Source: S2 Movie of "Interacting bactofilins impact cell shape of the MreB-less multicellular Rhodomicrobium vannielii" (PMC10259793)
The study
The authors develop genetic tools for R. vannielii, a photosynthetic bacterium without the MreB cytoskeleton. Its mother cells extend thin polar hyphae, and daughter cells form as buds at the hyphal tips. They delete and fluorescently tag its three bactofilins (BacA, BacB, BacC), proteins that polymerize into filaments, to test their role in cell shape.

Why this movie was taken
Still images show only single moments, so the authors filmed living cells to follow BacA over growth. The cells carry bacA fused to mNeonGreen at its native chromosomal site. Green is BacA-mNeonGreen; grey is phase contrast, showing cell outlines. Three panels stand side by side, apparently separate fields. Cells grew in liquid medium in glass-bottom wells under constant lamp light, which limited resolution and focus stability. Images were taken every 15 min; frames may be repeated in the file. No clock is printed, and the length of the white scale bar is not stated.

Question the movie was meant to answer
Where is BacA in the cell, and does its position change as cells grow?

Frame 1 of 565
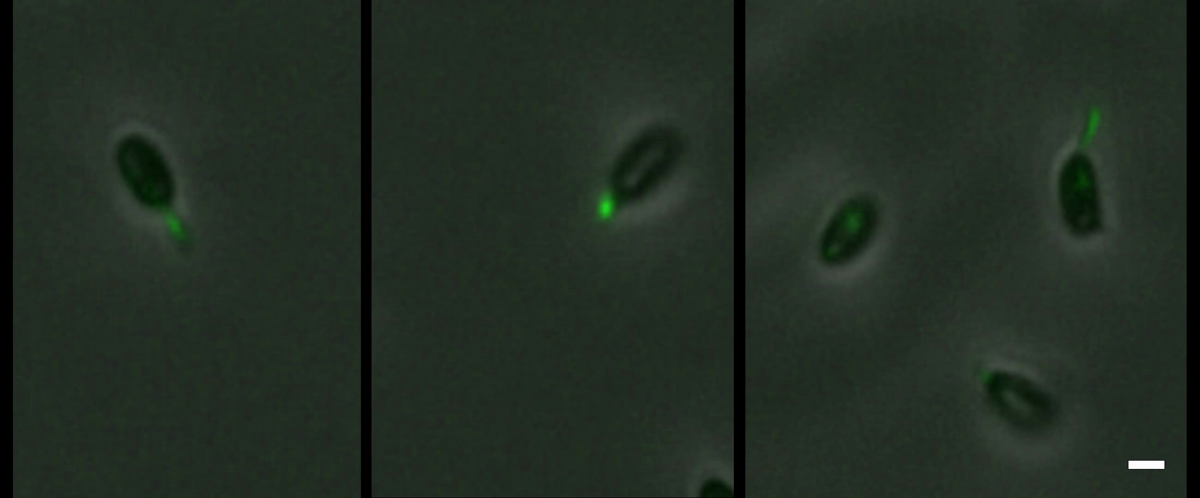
These are single *Rhodomicrobium vannielii* cells, each an ovoid mother body that grows by extending a thin hypha from one pole and later swelling a bud at its tip. Without MreB to guide wall synthesis, the cell needs another way to confine growth to a narrow tube. Bactofilins are candidates: they polymerize without nucleotides, and in other bacteria they often sit on the membrane and help localize wall-modifying enzymes. Because BacA-mNeonGreen is made from its native site, the movie can ask whether BacA stays at the hyphal base, follows the growing tip, or moves into the bud.

The cells start at different apparent stages, none with an obvious bud. In the left panel, BacA lies in a short polar hypha; in the middle panel, it forms a compact focus at one pole, probably where a hypha is just emerging. In the right panel, one cell holds BacA as a streak along its hypha, stronger away from the body than at the neck, with fainter patches inside the mother body as well. A second has a faint polar spot, and a third has no visible hypha but weak patches in the body. Pigment autofluorescence may add an even glow, but patches suggest some BacA is already assembled there. BacA is therefore polarized in most cells, but one frame cannot show whether it arrives before outgrowth.

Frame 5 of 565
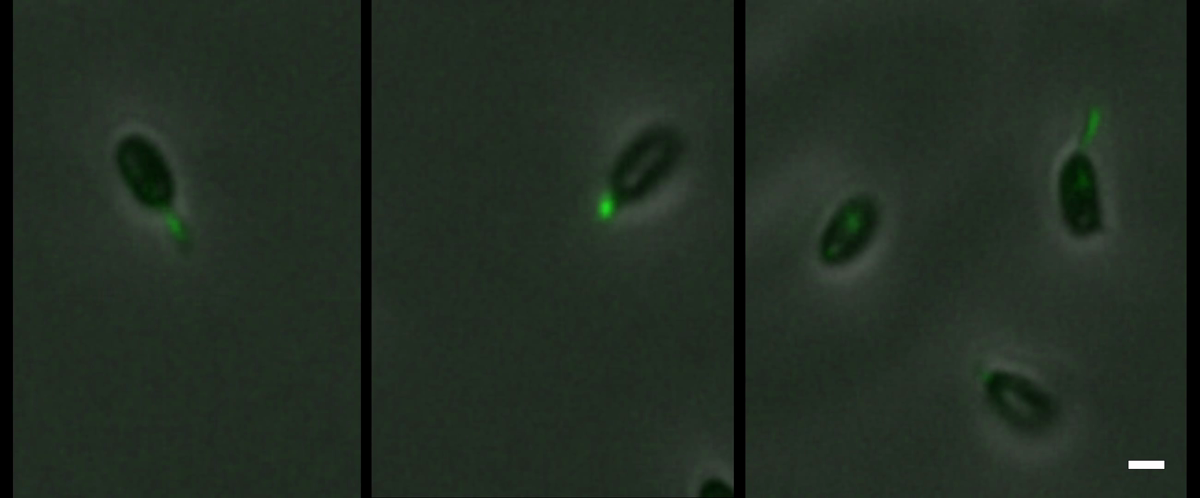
These frames repeat a single time point, so they say nothing about whether BacA is stably anchored or whether the cells are growing: each hypha keeps its length and BacA stays in the same hyphae and at the same poles simply because no new image has been taken.

The left cell does add a detail about position: BacA is concentrated in the part of the hypha nearer the mother body and fades before the phase-dark tip. BacA therefore does not simply cap the growing end here. In the right-panel cell with the longer hypha, BacA instead lies farther from the body. That difference could mean BacA shifts outward as a hypha lengthens, or just that cells differ or are focused differently; only following one hypha through its growth can separate these.

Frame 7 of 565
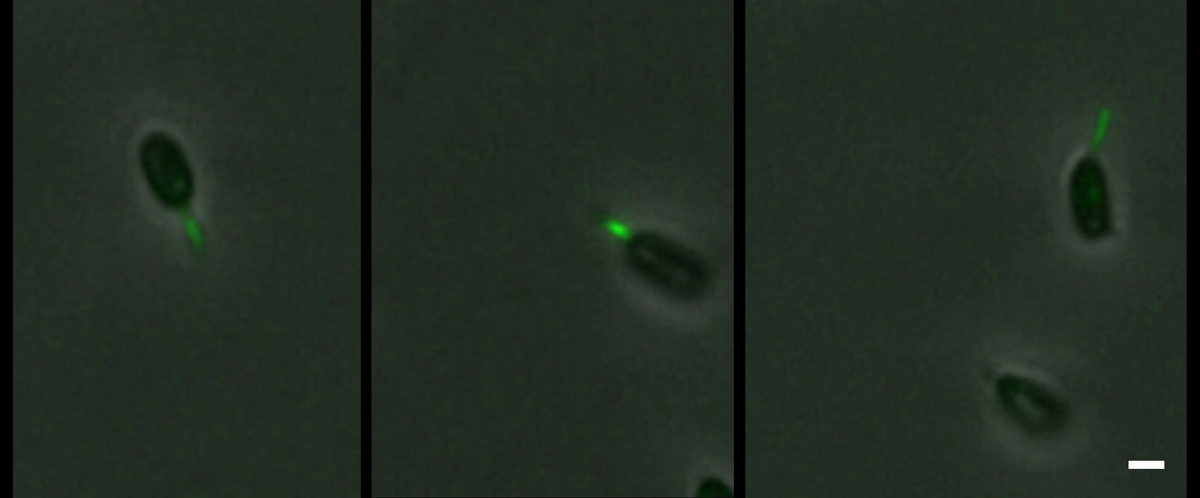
BacA keeps its place at the hyphal pole while the cells themselves move, so its position is tied to the cell's own polarity. The middle cell swings its body through a large angle, yet BacA stays at the same pole and turns with it. Because that pole shifts much less than the far end of the body, the cell probably pivots around a loosely attached hypha or pole. Its BacA now appears as a short rod in line with the cell axis, with a faint dark extension beyond it. The earlier "compact focus" was therefore probably a short BacA-filled hypha seen tilted or out of focus; real elongation is possible but cannot be separated from the turn.

The other two BacA-bearing hyphae keep their patterns, without clear growth. The cell lacking a visible hypha has left the right panel: it may have been an unattached, perhaps motile swarmer, or simply drifted away.

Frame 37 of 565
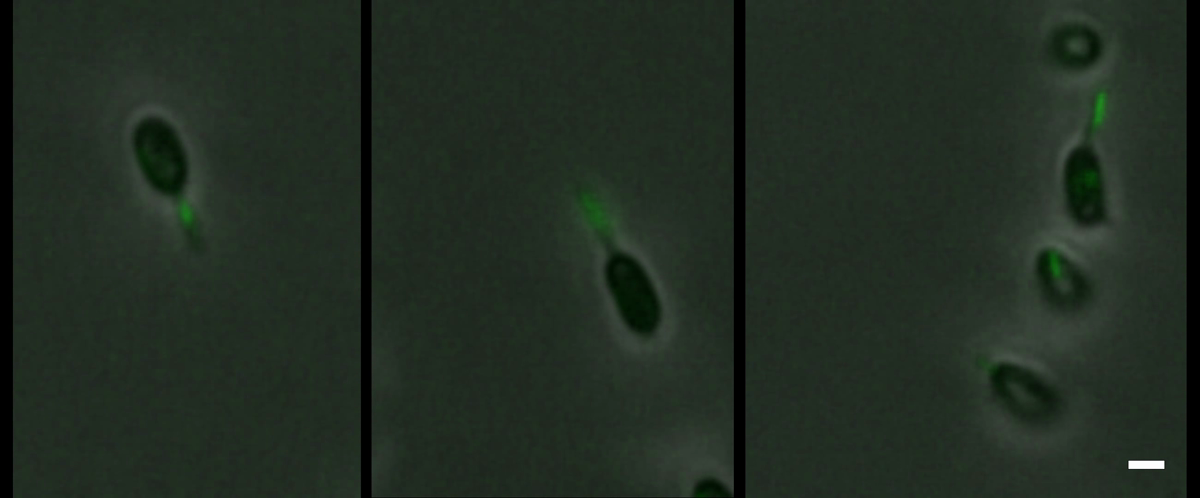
BacA moves outward from the mother body in the middle cell, the first redistribution followed within one hypha. After the cell swings again, BacA begins right at the pole. While the body then stays almost still, a BacA-poor neck opens between them and the signal moves farther out. This probably reflects hyphal elongation, with BacA keeping pace with the advancing end; insertion of new wall at the base could also carry a stable BacA assembly outward. The hypha is out of focus, so tilt may exaggerate its lengthening, and its dimming cannot be read as BacA loss.

The long-hypha cell in the right panel supports this: BacA becomes a shorter distal segment beyond a longer bare neck. The left cell differs, keeping BacA near the base with phase-dark hypha beyond it, so BacA does not always follow the tip. Two cells have newly settled or drifted into the right panel; one has BacA concentrated near one pole, where an upward-tilted hypha cannot be excluded.

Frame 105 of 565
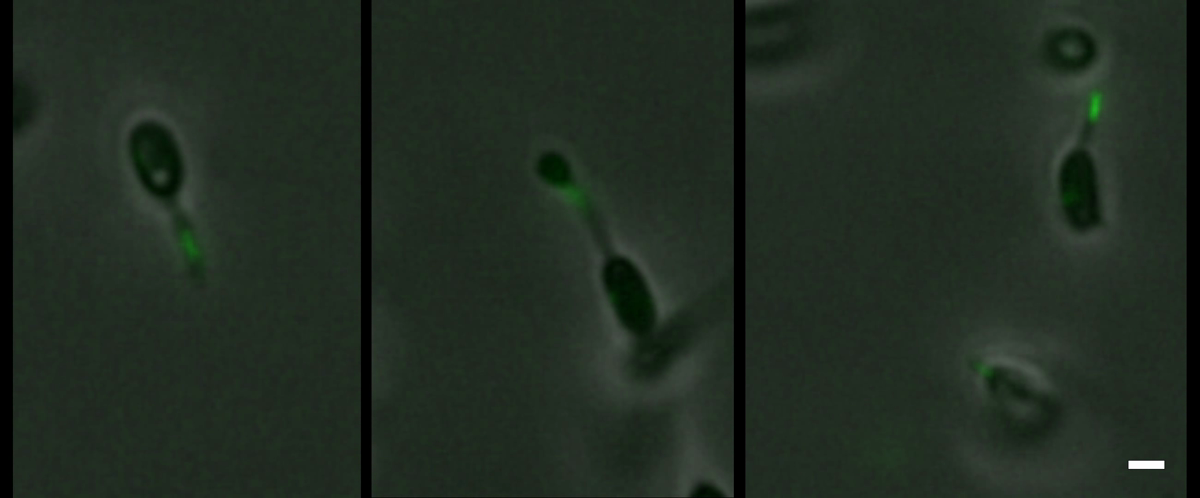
The middle cell switches from lengthening a thin hypha to building a daughter: its hyphal tip swells from a small dark point into a rounded bud. BacA stays in the hypha just behind the bud, with no visible enrichment inside it. The BacA zone then shortens mainly from the mother side, leaving a patch near the bud neck. Filaments may be lost proximally or repacked toward the neck, though bleaching or focus could exaggerate this. BacA is thus placed to keep the tube narrow while wall growth widens the tip; in *Hyphomonas neptunium*, bactofilins help restrict growth to the bud [PMC10945521], but function is not tested here.

The left cell corrects my earlier contrast: as its hypha lengthens, BacA moves outward, leaving a bare neck behind and a short dark tip ahead. The upper right cell concentrates BacA without budding: its hyphal segment becomes shorter and clearly brighter, while the fainter patches inside its mother body dim. The body may be supplying the hypha, although sharper focus could account for part of the gain. The lowest right cell keeps BacA in a short polar outgrowth, probably a young hypha; its neighbour turns and leaves.

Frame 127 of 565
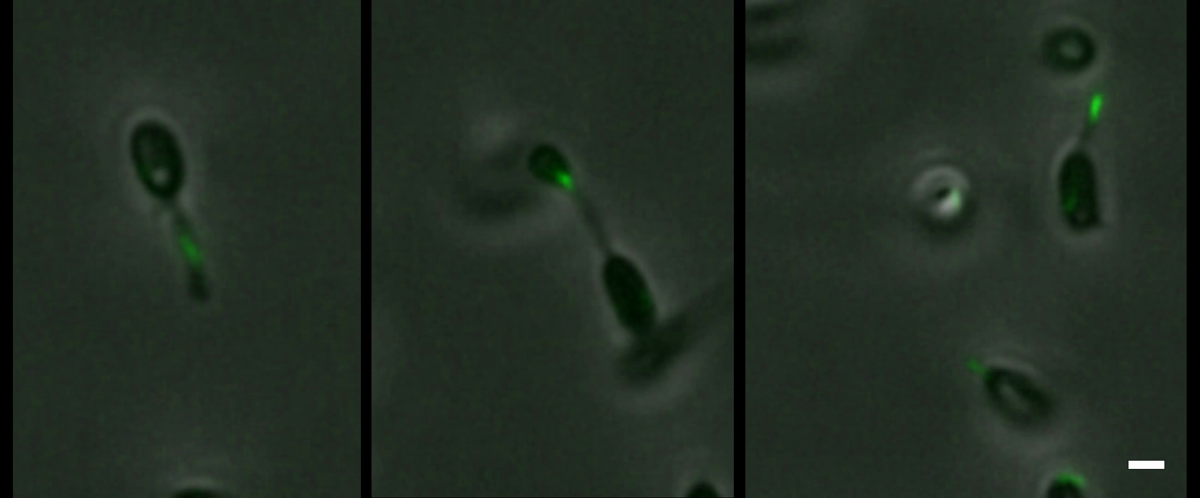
The middle cell moves its BacA from the hypha to the bud junction as the daughter enlarges. BacA is first a streak behind the bud, then, probably within one 15-minute step, a compact, brighter focus at the bud's hypha-facing end. The bud meanwhile grows from round to ovoid. Filaments may slide and bundle there, or disassemble and reassemble; sharper focus could account for part of the brightening. Whether BacA sits in the neck or just inside the bud is unresolved. Most of the hypha is now BacA-poor yet stays thin, so my idea that BacA keeps the tube narrow fits a local role at the junction better than continuous support of finished wall.

The left cell probably begins the same sequence: its tip thickens into a small dark swelling, with BacA still spread along the hypha behind it. The upper right hypha hardly changes, and the lower one comes into better focus with BacA still in its short outgrowth. A newly arrived cell carries a polar BacA spot, then tips toward end-on, so its later signal is hard to place.

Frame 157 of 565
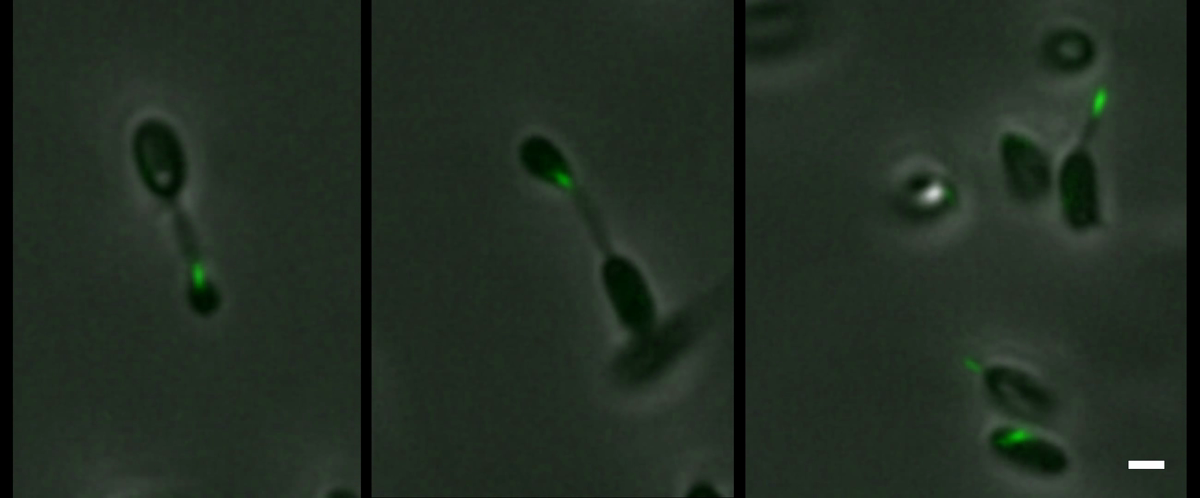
The left cell now repeats what the middle cell did: its hyphal tip swells first, and BacA gathers at the bud junction afterward. The small dark tip rounds up gradually while BacA remains a diffuse streak behind it. Then, in one 15-minute step, the streak gives way to a compact, brighter focus at the bud's hypha-facing end, leaving most of the hypha BacA-poor. Signal over the hypha and bud rises only slightly, so this looks like repacking of existing BacA more than a burst of new protein. A second cell with the same order makes a chance focus change less likely. BacA is probably not needed as a compact focus to start swelling.

The middle bud elongates into a tapered ovoid while BacA holds its place at the narrow end, so the junctional position is kept as the daughter grows.

The upper right hypha argues against the bud being the necessary cue: its distal BacA is already a segment as short as the two junction foci, with no bud visible. Compaction can therefore come before swelling as well as after it. A cell arriving from below carries a BacA streak over its body that turns with it, perhaps a hypha projected across the body.

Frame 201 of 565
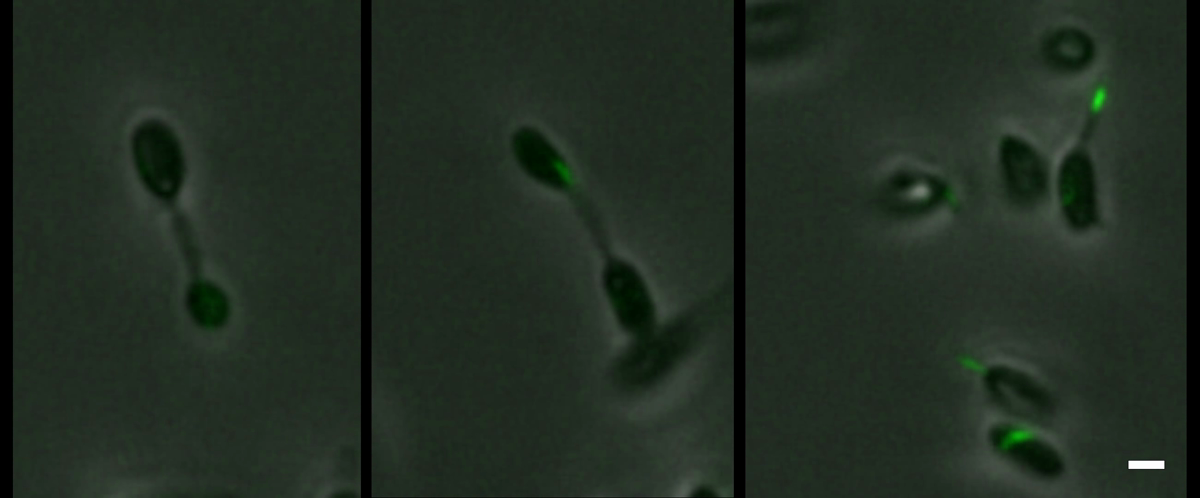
The left cell abruptly loses its compact BacA focus as its bud grows. BacA stays at the junction while the small round bud widens, with the focus shortening a little, then within about one imaging step it is replaced by diffuse signal filling the bud, with little in the hypha. The assembly may have come apart and released BacA into the daughter; a bud tilting or leaving the focal plane could also blur it, though its outline stays fairly sharp. Because the mother body does not brighten equally, simple autofluorescence seems a weaker explanation.

The middle cell keeps its BacA assembled as its bud lengthens, but the focus loosens into a dimmer streak reaching along the bud's narrow end. This favours BacA lying at least partly inside the bud, a position I left unresolved.

The upper right hypha remains budless with distal BacA, and the lower short hypha still carries BacA without clear growth. In the lowest cell the streak reorients reversibly, which fits rolling better than redistribution.

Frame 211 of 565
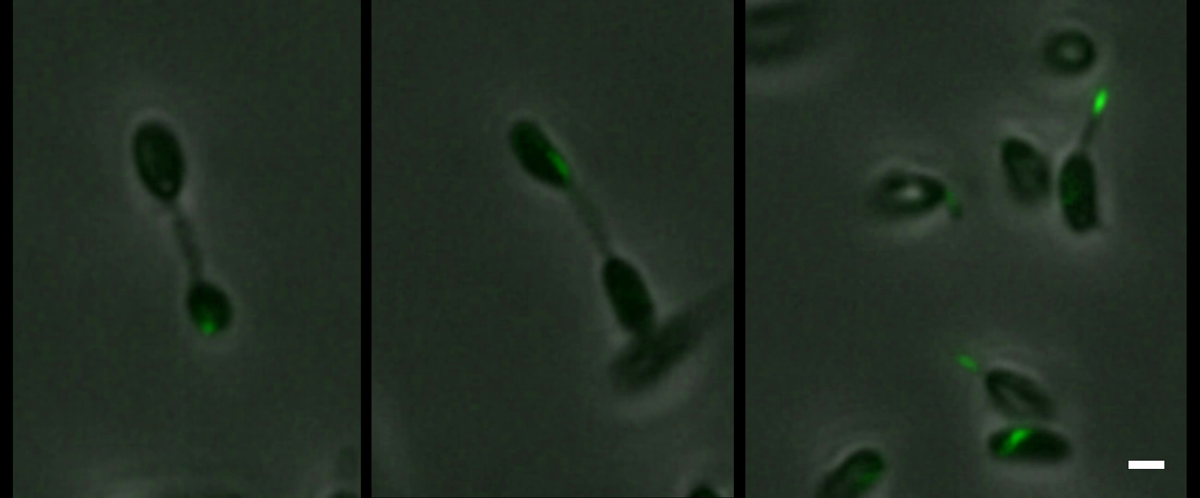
The left cell rebuilds a BacA focus inside its bud, now at the free pole, opposite the hypha. The diffuse bud signal gathers into this small patch in one 15-minute step. From junction focus through diffuse bud to polar patch, the total signal in hypha and bud stays nearly constant, which fits redistribution of an existing pool better than loss and new synthesis. Because rolling about the hypha axis could not carry a junctional focus to the far pole, this looks like true relocation. However, the polar state rests on a single image, which the left panel then simply repeats, so its persistence is untested. A guess is that BacA marks the pole for a future hypha: in the study's wild-type movie, a daughter still attached to its mother extends its next hypha from that pole. No outgrowth is visible here.

The middle bud keeps lengthening, and its BacA streak moves deeper inside along one flank, starting to leave the narrow end. Both buds contain BacA but at different positions.

The lower short hypha now shows a clear BacA-poor neck, reached by a slow outward creep more than a sudden jump. The upper right hypha is unchanged.

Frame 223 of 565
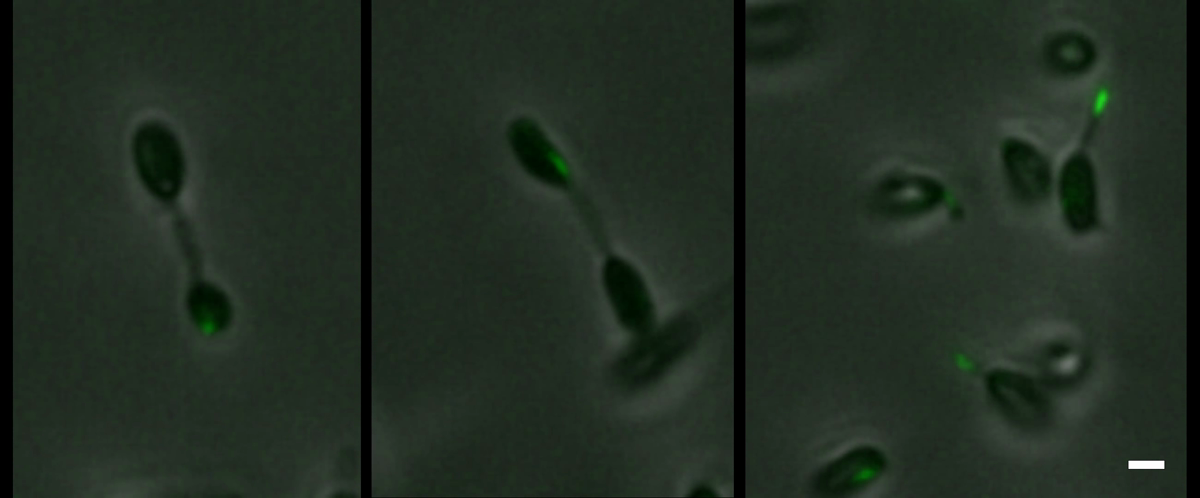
The middle daughter keeps growing, lengthening by about 4% in this single 15-minute step, while its BacA stays a flank streak near the narrow end. BacA therefore remains assembled against the envelope of a bud whose wall is still expanding. The left panel repeats its last image, so it cannot show whether the left daughter's polar BacA lasts or what follows it.

The lower hypha retains its BacA-poor neck, with BacA now a shorter patch beyond it. This modestly supports an outward shift, but the body turns and blurs in the same step, so tilt could shorten the patch.

The neighbour carrying the bright streak disappears from its place as a refractile, nearly end-on cell appears close by. It may be the same cell tipped upright, so the lost streak is not evidence of BacA disassembly. The upper right hypha keeps its distal BacA and remains budless.

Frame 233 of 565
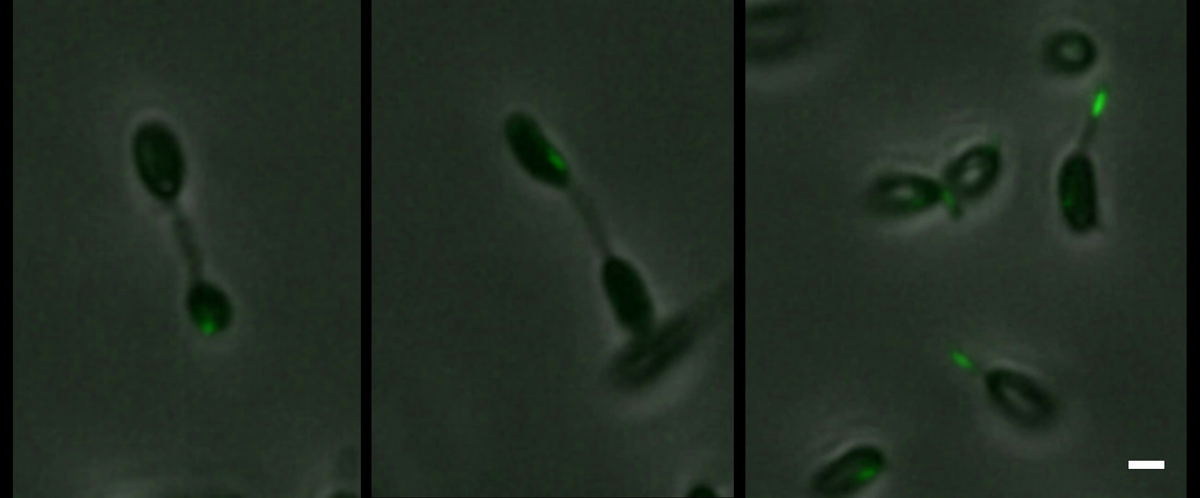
The middle daughter carries BacA deeper into itself as it lengthens. Over two imaging steps the bud grows by about another 5%, and the flank streak draws away from the hypha-facing end, leaving the tapered base of the bud BacA-poor. Since the bud's base stays put, this is movement into the daughter and not growth of the bud past a fixed mark; sliding along the envelope or loss at one end and gain at the other would look alike. The left panel adds no new images.

The lower hypha's BacA lies again as a thin streak in line with the hypha once the body settles, so the shorter patch I described was probably tilt. The BacA-poor neck persists through that change, which strengthens the case for a real outward position.

In the right panel's leftmost cell, which arrived end-on and has gradually lain down, BacA occupies a short polar outgrowth close to the body, with a dark tip beyond it. This resembles the early arrangement in the left cell, although part of its body is out of focus. Nearby cells leave or resettle, while the upper right hypha keeps its distal BacA without a clear bud.

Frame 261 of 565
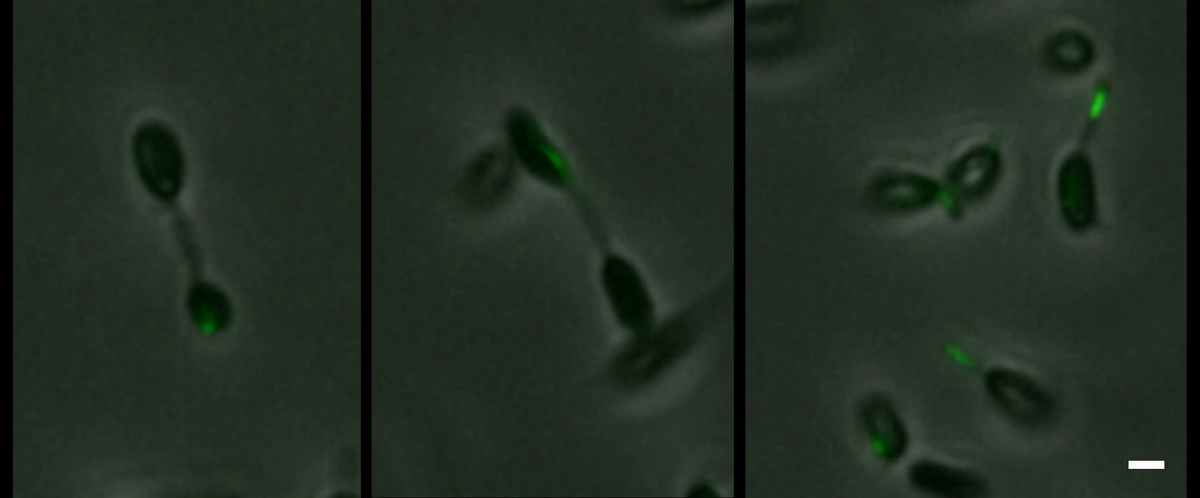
The upper right cell probably begins a daughter: a small dark point appears at the tip of its long-quiet hypha, just beyond the compact BacA segment. Here BacA was already gathered at the hyphal end several hours before any swelling, unlike in the left and middle cells, where it condensed only after the bud had formed. In *Hyphomonas neptunium*, BacA likewise reaches the distal stalk before budding begins [PMC10945521].

The middle daughter keeps its BacA assembled along one flank, but the compact patch becomes a longer, thinner streak following the bud's long axis. The filaments may be extending or spreading along the envelope as the daughter matures. A slight roll of the bud could also bring a flank assembly into fuller view. The bud lengthens by about another 5%, so growth is slowing but not finished.

The lower right hypha carries a longer but fainter BacA streak, still beyond its bare neck, and the streak's outer end lies farther from the mother, which fits slow elongation. Below it, the BacA-bearing cell either turns and shifts or is replaced by another with BacA near one pole, as a darker cell settles alongside.

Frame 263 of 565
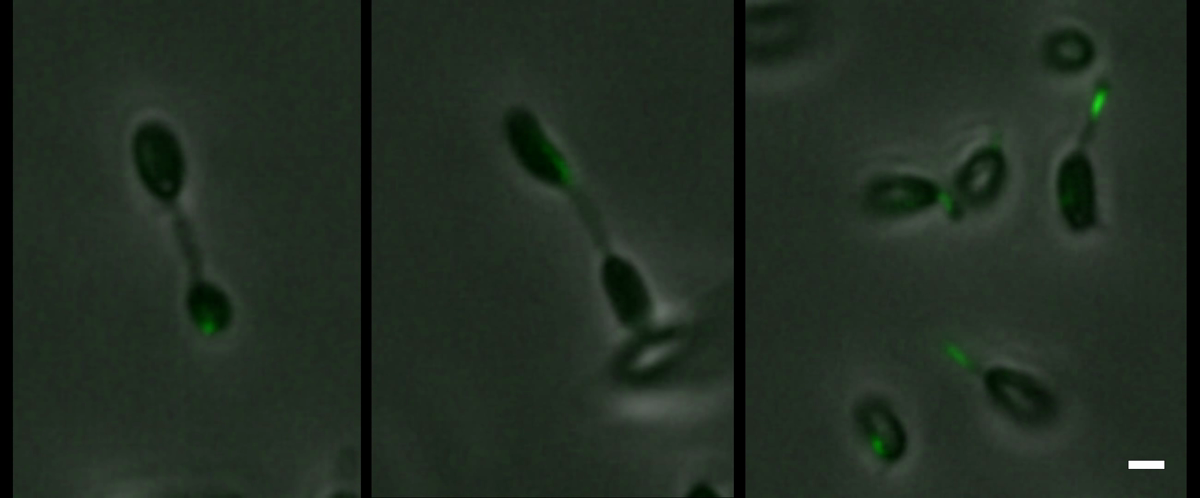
BacA stays assembled in the middle daughter across this single 15-minute step, but the brighter patch within the flank streak evens out, leaving a thinner line along one side that reaches the hypha-facing end. Filaments may be spreading along the envelope, but a slight roll or focus change could do the same, and the bud does not clearly lengthen. The line's off-centre position still fits BacA lying against the envelope rather than free in the cytoplasm.

The upper right hypha keeps its compact BacA directly behind the newly dark tip, and the lower hypha, still without a bud, keeps its BacA beyond a bare neck. Unattached cells account for most other changes: one leaves the middle daughter's side, another leaves the lowest BacA-bearing cell, and the cell beside the middle mother turns refractile, probably by tilting or shifting in depth. The lowest cell's BacA stays near the same pole after its neighbour leaves.

